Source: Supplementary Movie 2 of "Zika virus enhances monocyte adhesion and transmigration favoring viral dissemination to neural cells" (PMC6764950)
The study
The authors expose human primary monocytes from blood donors to Zika virus and test how the cells interact with endothelium, using cultured cell layers, brain tissue models and living zebrafish embryos.

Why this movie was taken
It is part of the description of injected monocytes in flowing blood. Prelabelled monocytes (magenta) were injected into the duct of Cuvier of an immobilised Tg(fli1a:eGFP) embryo, 48 h post fertilization, whose endothelial cells express EGFP (green). Filming was by epifluorescence, within 0-5 min of injection. According to the methods, only the monocyte channel was recorded live; the green vasculature is a single image taken afterwards and used as a background, so it is not expected to change. One panel; clock in mm:ss, from 0:00 to 0:53. No scale bar is visible in the frames supplied. The paper compares uninfected, Zika-infected and antibody-enhanced Zika-infected monocytes; which was filmed here is not stated.

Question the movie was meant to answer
How do human monocytes behave in the zebrafish vasculature just after injection?

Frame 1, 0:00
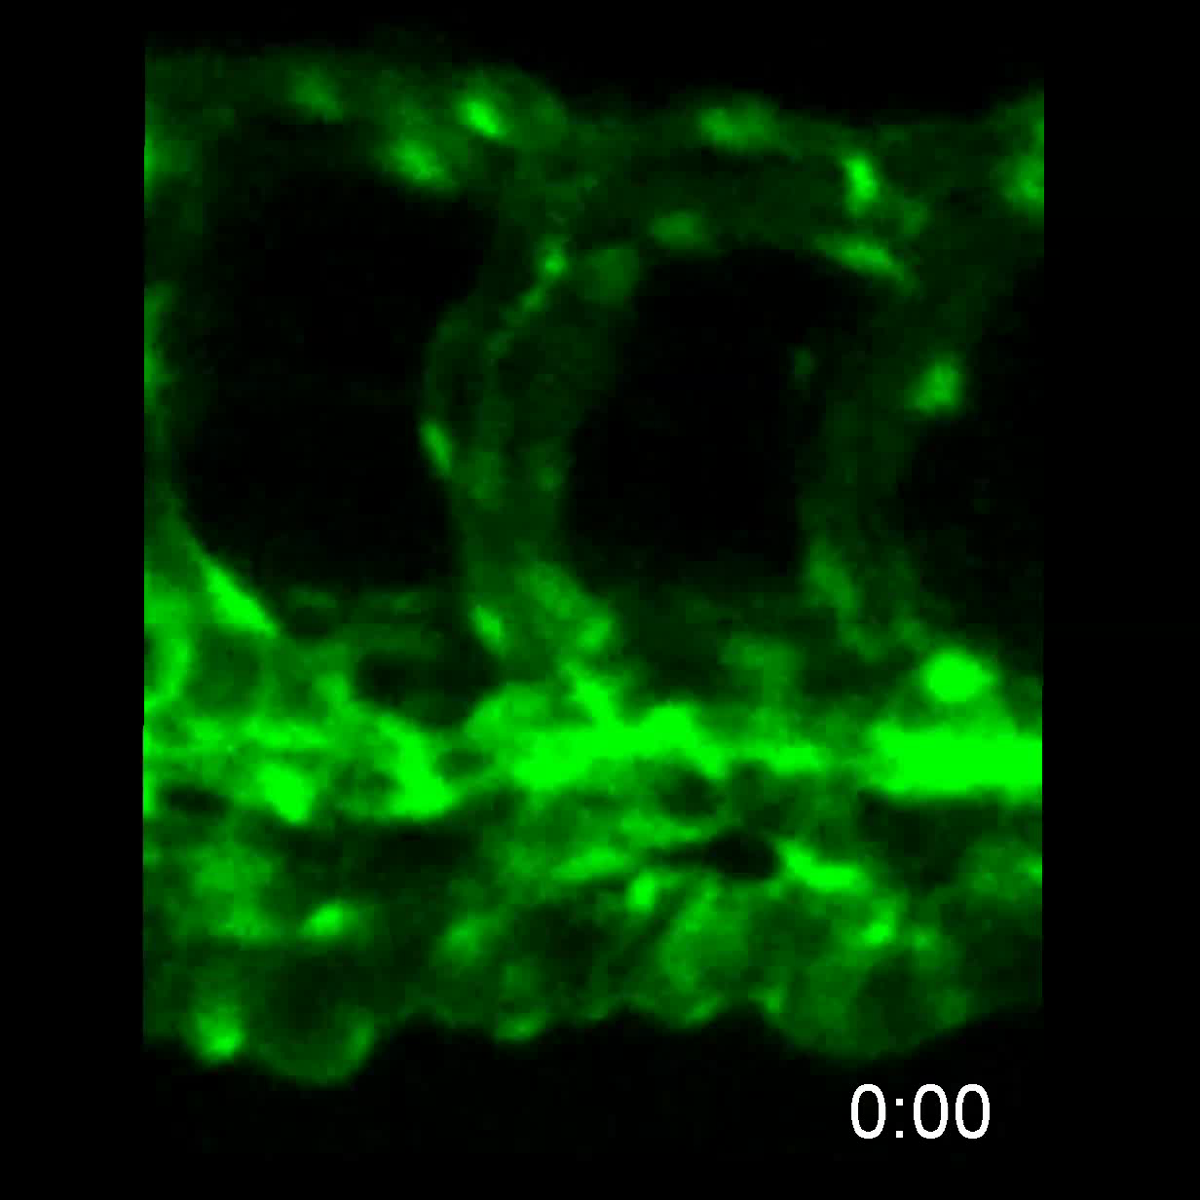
The endothelium of a two-day-old zebrafish embryo's tail forms the closed circuit into which human monocytes have just been injected. EGFP, expressed from the endothelial fli1a promoter, outlines its parts. Paired walls of the intersegmental vessels climb between the somites to the dorsal longitudinal vessel. Below their roots lies the axial region, where the caudal artery probably runs above the caudal vein plexus, a honeycomb of channels around avascular gaps along the ventral edge. The brightest spots are probably thicker endothelial cell bodies or overlapping walls.

At this age the heart normally drives pulsatile blood tailward through the artery, some of it through the intersegmental vessels, and back more slowly through the plexus. Cells injected into the duct of Cuvier enter just upstream of the heart, so they should reach the tail by arterial flow. The experiment tests whether they are simply carried along or brake and hold on to endothelium. In other systems, selectins and integrins oppose shear during such capture, and slow venous flow favours it.

No labelled monocyte is discernible here, so none appears to have arrested in this segment yet, though dim or very fast cells could be missed. The static vessel image cannot show whether blood is flowing.

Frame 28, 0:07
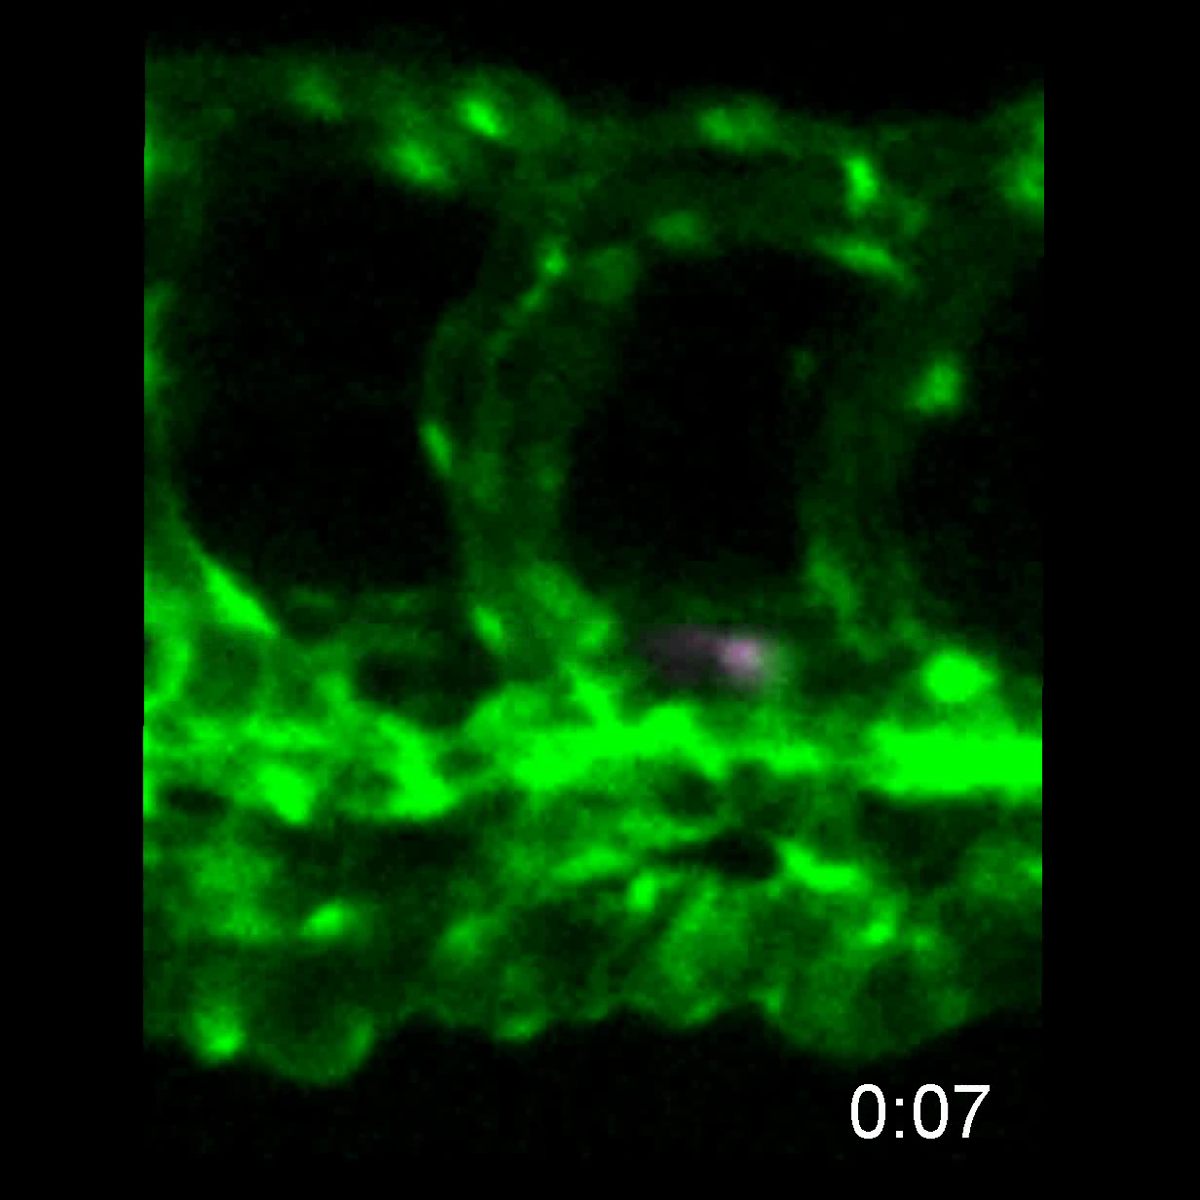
Blood is now carrying human monocytes through this tail segment. A first bright cell enters the dorsal axial channel, just under the intersegmental vessel roots, at about 0:05 and crosses nearly two intersegmental spacings in three-quarters of a second. As it nears the far end at 0:06, a dimmer labelled body enters behind it and has covered more than one and a half spacings by 0:07. Their position fits the caudal artery, in which case the direction of travel is tailward. This is the first evidence here that the circuit is perfused.

The first cell covers about one spacing in one quarter second but less than half a spacing in the quarters before and after, as a pulsing heart would predict, and it looks round when it slows. The dim body's stretched, uneven outline is therefore probably motion during the exposure, not spreading. Its dimness could mean a fragment, a poorly labelled cell or one out of focus.

Assuming intersegmental vessels some 60–80 µm apart, the first cell averages roughly 150–200 µm/s. In another tail from this study the vessels lie nearer 50–60 µm apart, so true speeds could be about a fifth lower. No monocyte has arrested, and none is visible in the venous plexus.

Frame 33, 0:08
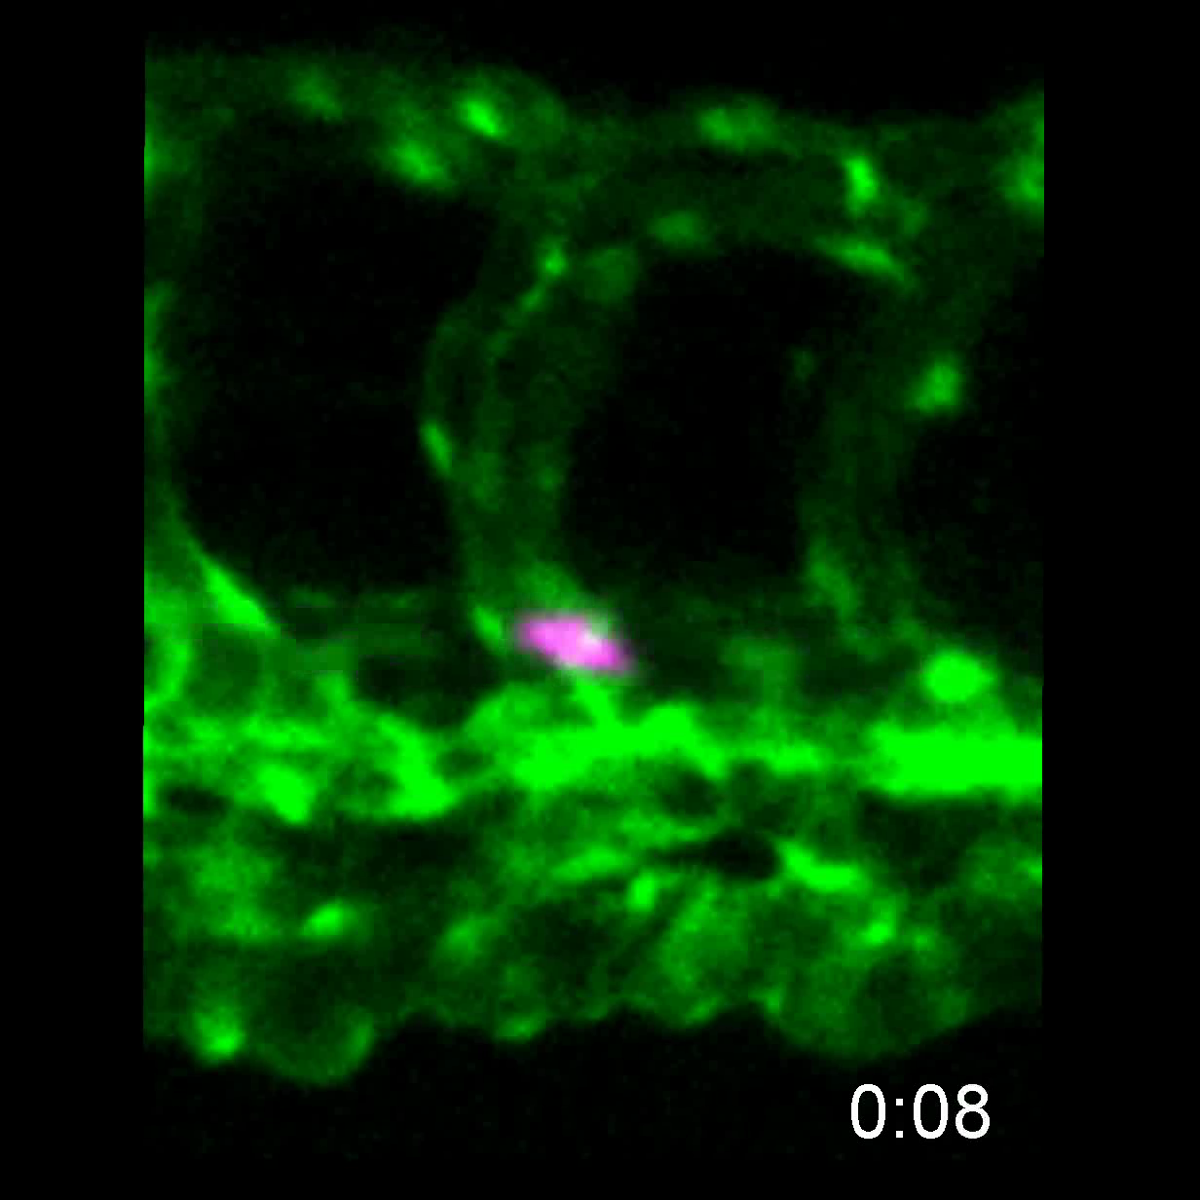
The arterial stream carries the dim body out of this segment and brings in a second bright monocyte, so the cells are passing through rather than settling. The dim body keeps to the channel under the intersegmental vessel roots, covers roughly half an intersegmental spacing per quarter second, or over 100 µm/s on the assumed somite size, and leaves at the presumed tailward end. The new monocyte appears at the opposite end about half a second later, probably too soon for either earlier cell to have recirculated. I number only the bright, full-sized cells from here.

The second monocyte arrives as a long streak, then looks more compact and bright at an intersegmental root, so it has probably slowed. A lull between heartbeats could explain this without adhesion, as could a brush against the wall or disturbed flow at the branch. One moment cannot distinguish a pause from capture, and its tilted shape is not evidence of spreading.

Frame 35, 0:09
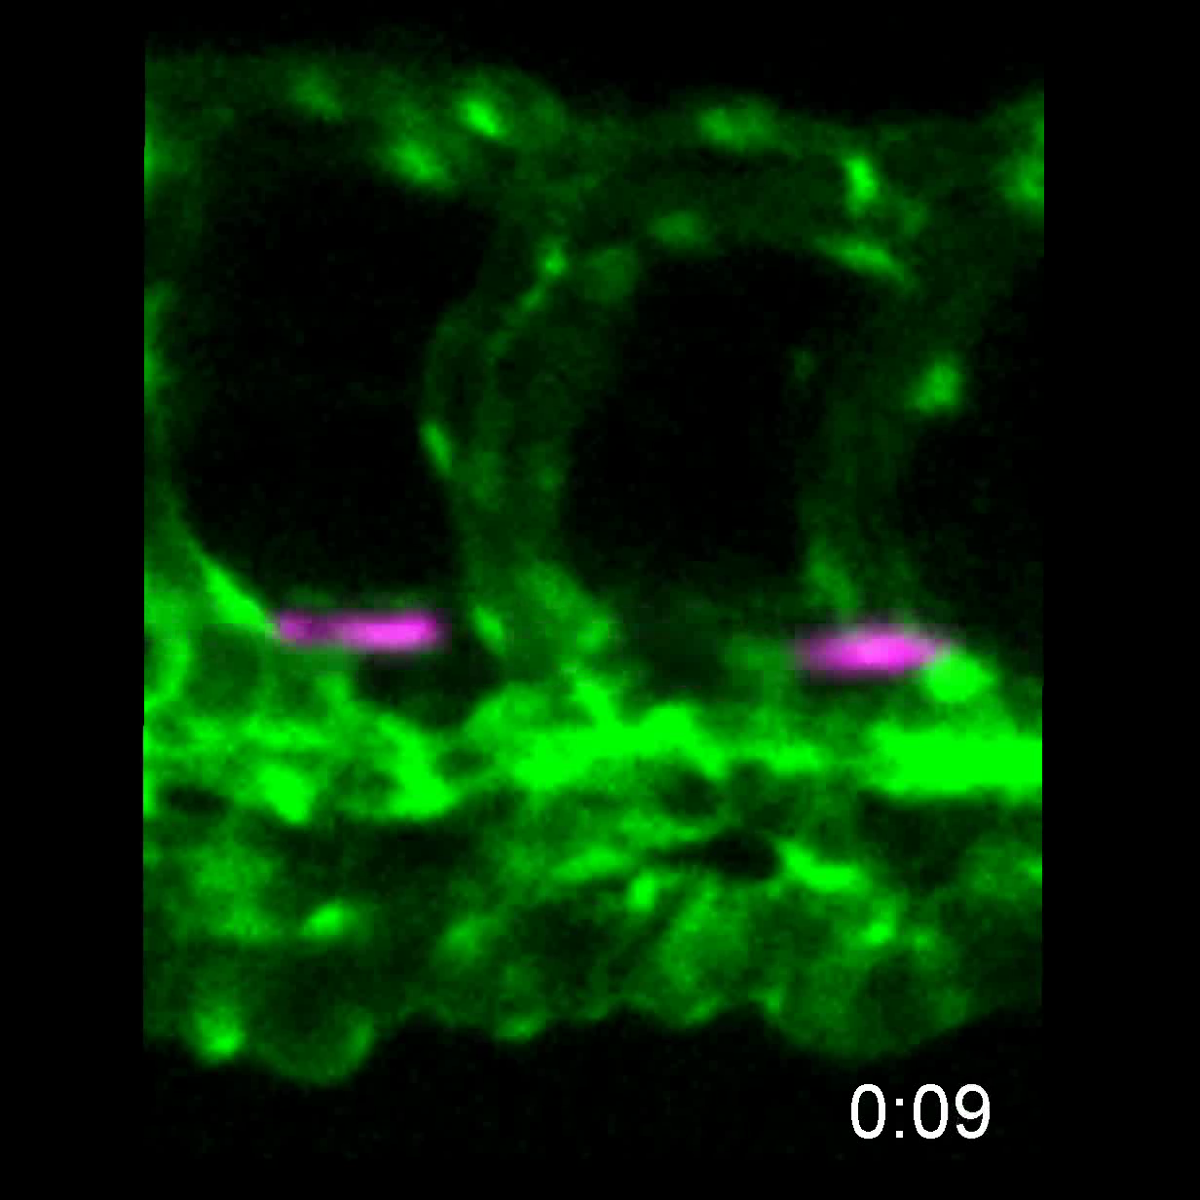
The second monocyte was not captured: it moves on from the intersegmental root and reaches the next one within about half a second, while a third labelled monocyte follows it along the presumed caudal artery. The second cell covers roughly a third of an intersegmental spacing in the first quarter second and about half in the next, or some 80 then 150 µm/s on the assumed somite size.

Mid-interval it looks compact, then it and the newcomer are both drawn out along the vessel by motion during the exposure. Two cells in different places streaking together suggests a shared surge of blood, so the earlier slowing was probably a lull between heartbeats, although brief wall contact remains possible.

While sharp, the second cell shows two lobes, tilted as before. It may be two monocytes stuck together or one deformed cell; uneven exposure of a moving cell is less likely but possible. No monocyte is visible in the plexus.

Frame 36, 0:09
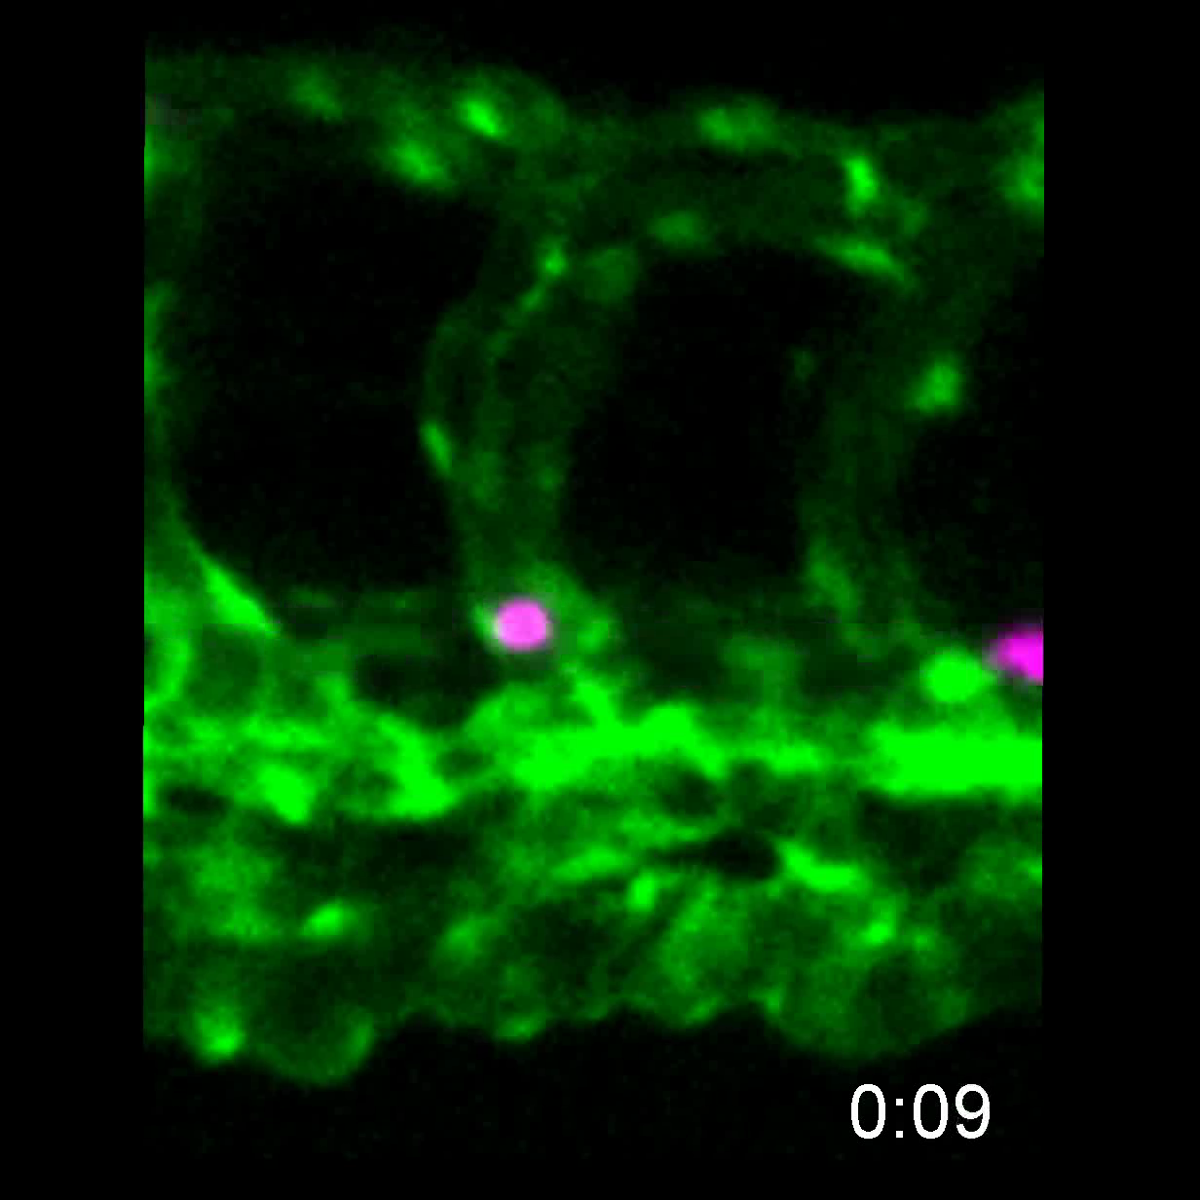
The blood is carrying the second and third monocytes in step, and both now seem to slow together, as expected if the heart's pulse sets their pace. Each advances roughly half an intersegmental spacing along the presumed caudal artery, keeping much the same distance apart. The third goes from a streak to a sharp disc at an intersegmental root, while the second, partly out of view, also looks less drawn out. This strengthens the case for a lull between heartbeats over independent braking by adhesion. The third cell does sharpen near the root where the second did earlier, so some slowing at the branch remains possible.

Once sharp, the third monocyte is round, about a sixth of an intersegmental spacing across, or 10–13 µm on the assumed somite size. That suits a single, unspread human monocyte and shows that its earlier length was motion during the exposure. It has not demonstrably arrested.

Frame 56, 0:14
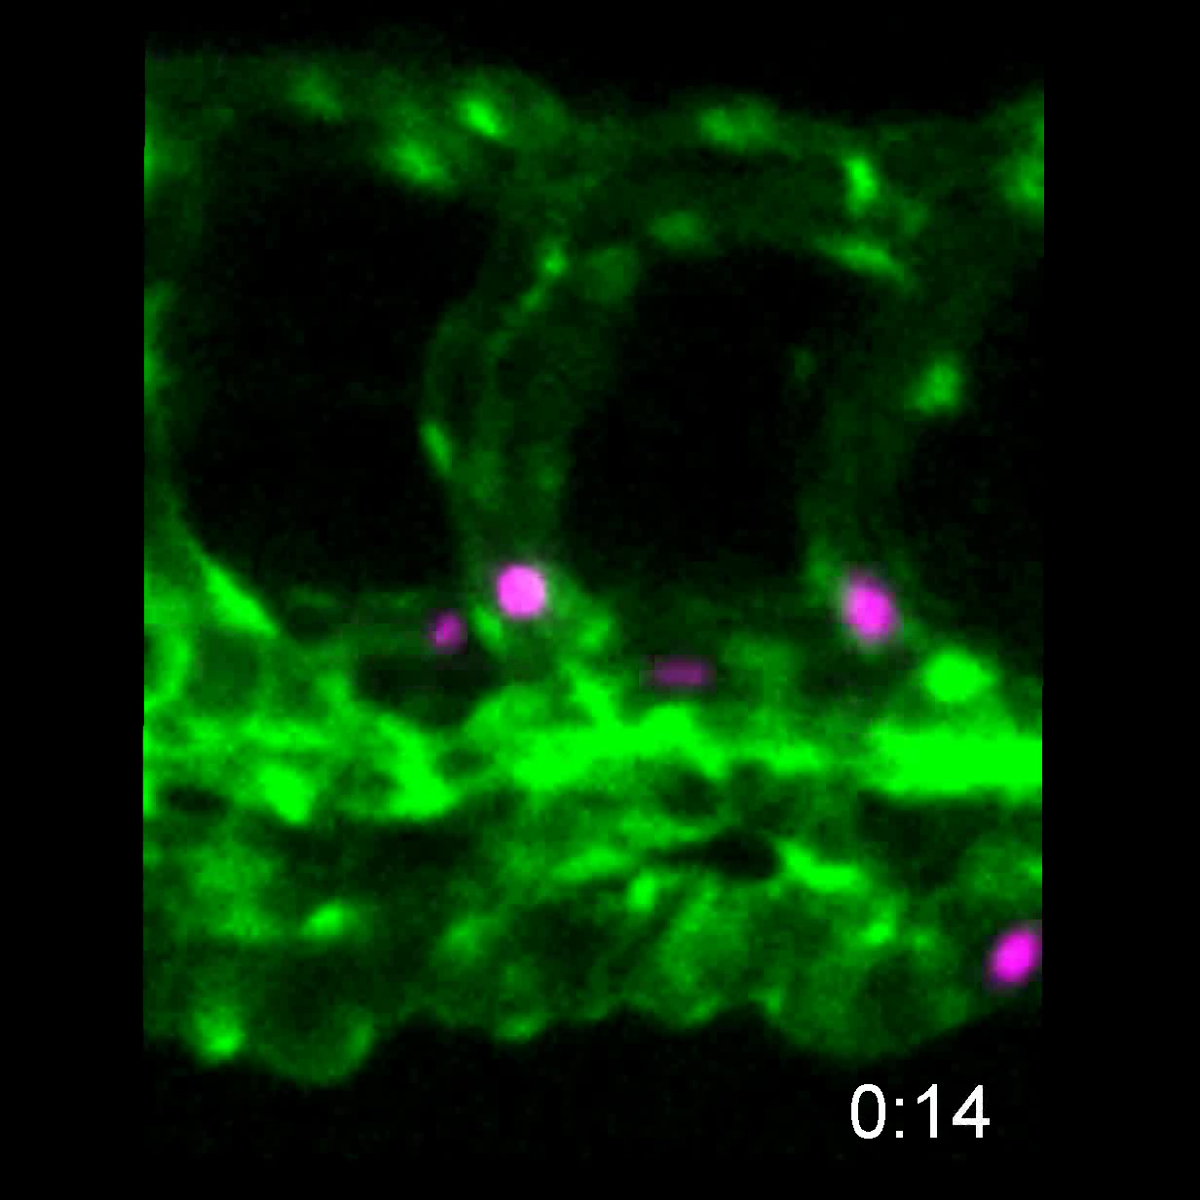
The third monocyte has stopped in the flowing blood. It shifts roughly half a cell diameter dorsally into the intersegmental vessel mouth by 0:10, then holds there for about four seconds while a dim labelled body and a fourth monocyte pass beneath it. A lull between heartbeats, which I favoured for its earlier slowing, cannot explain this hold. It remains round, so it shows no spreading; it may be adhering, or wedged in an entrance too narrow for a large human cell. In other two-day embryos these vessels have a lumen of only about 6 µm (PMC10721208).

The fourth monocyte crosses about one intersegmental spacing in a second, then slows several-fold near the artery's presumed ventral side, from perhaps 15 µm/s to about 5 µm/s, creeping on until just before 0:14. That fits rolling on endothelium, though rotation is not resolved and weaker flow remains possible.

A quarter second later it is gone from there, and a bright, elongated cell sits at the next intersegmental root, less than a third of a spacing away. This is most likely the fourth monocyte, swept off the wall into the branch, so its slowing was not lasting capture. Another appears at the ventral edge, the first seen in the venous plexus, suggesting that monocytes have reached the return side.

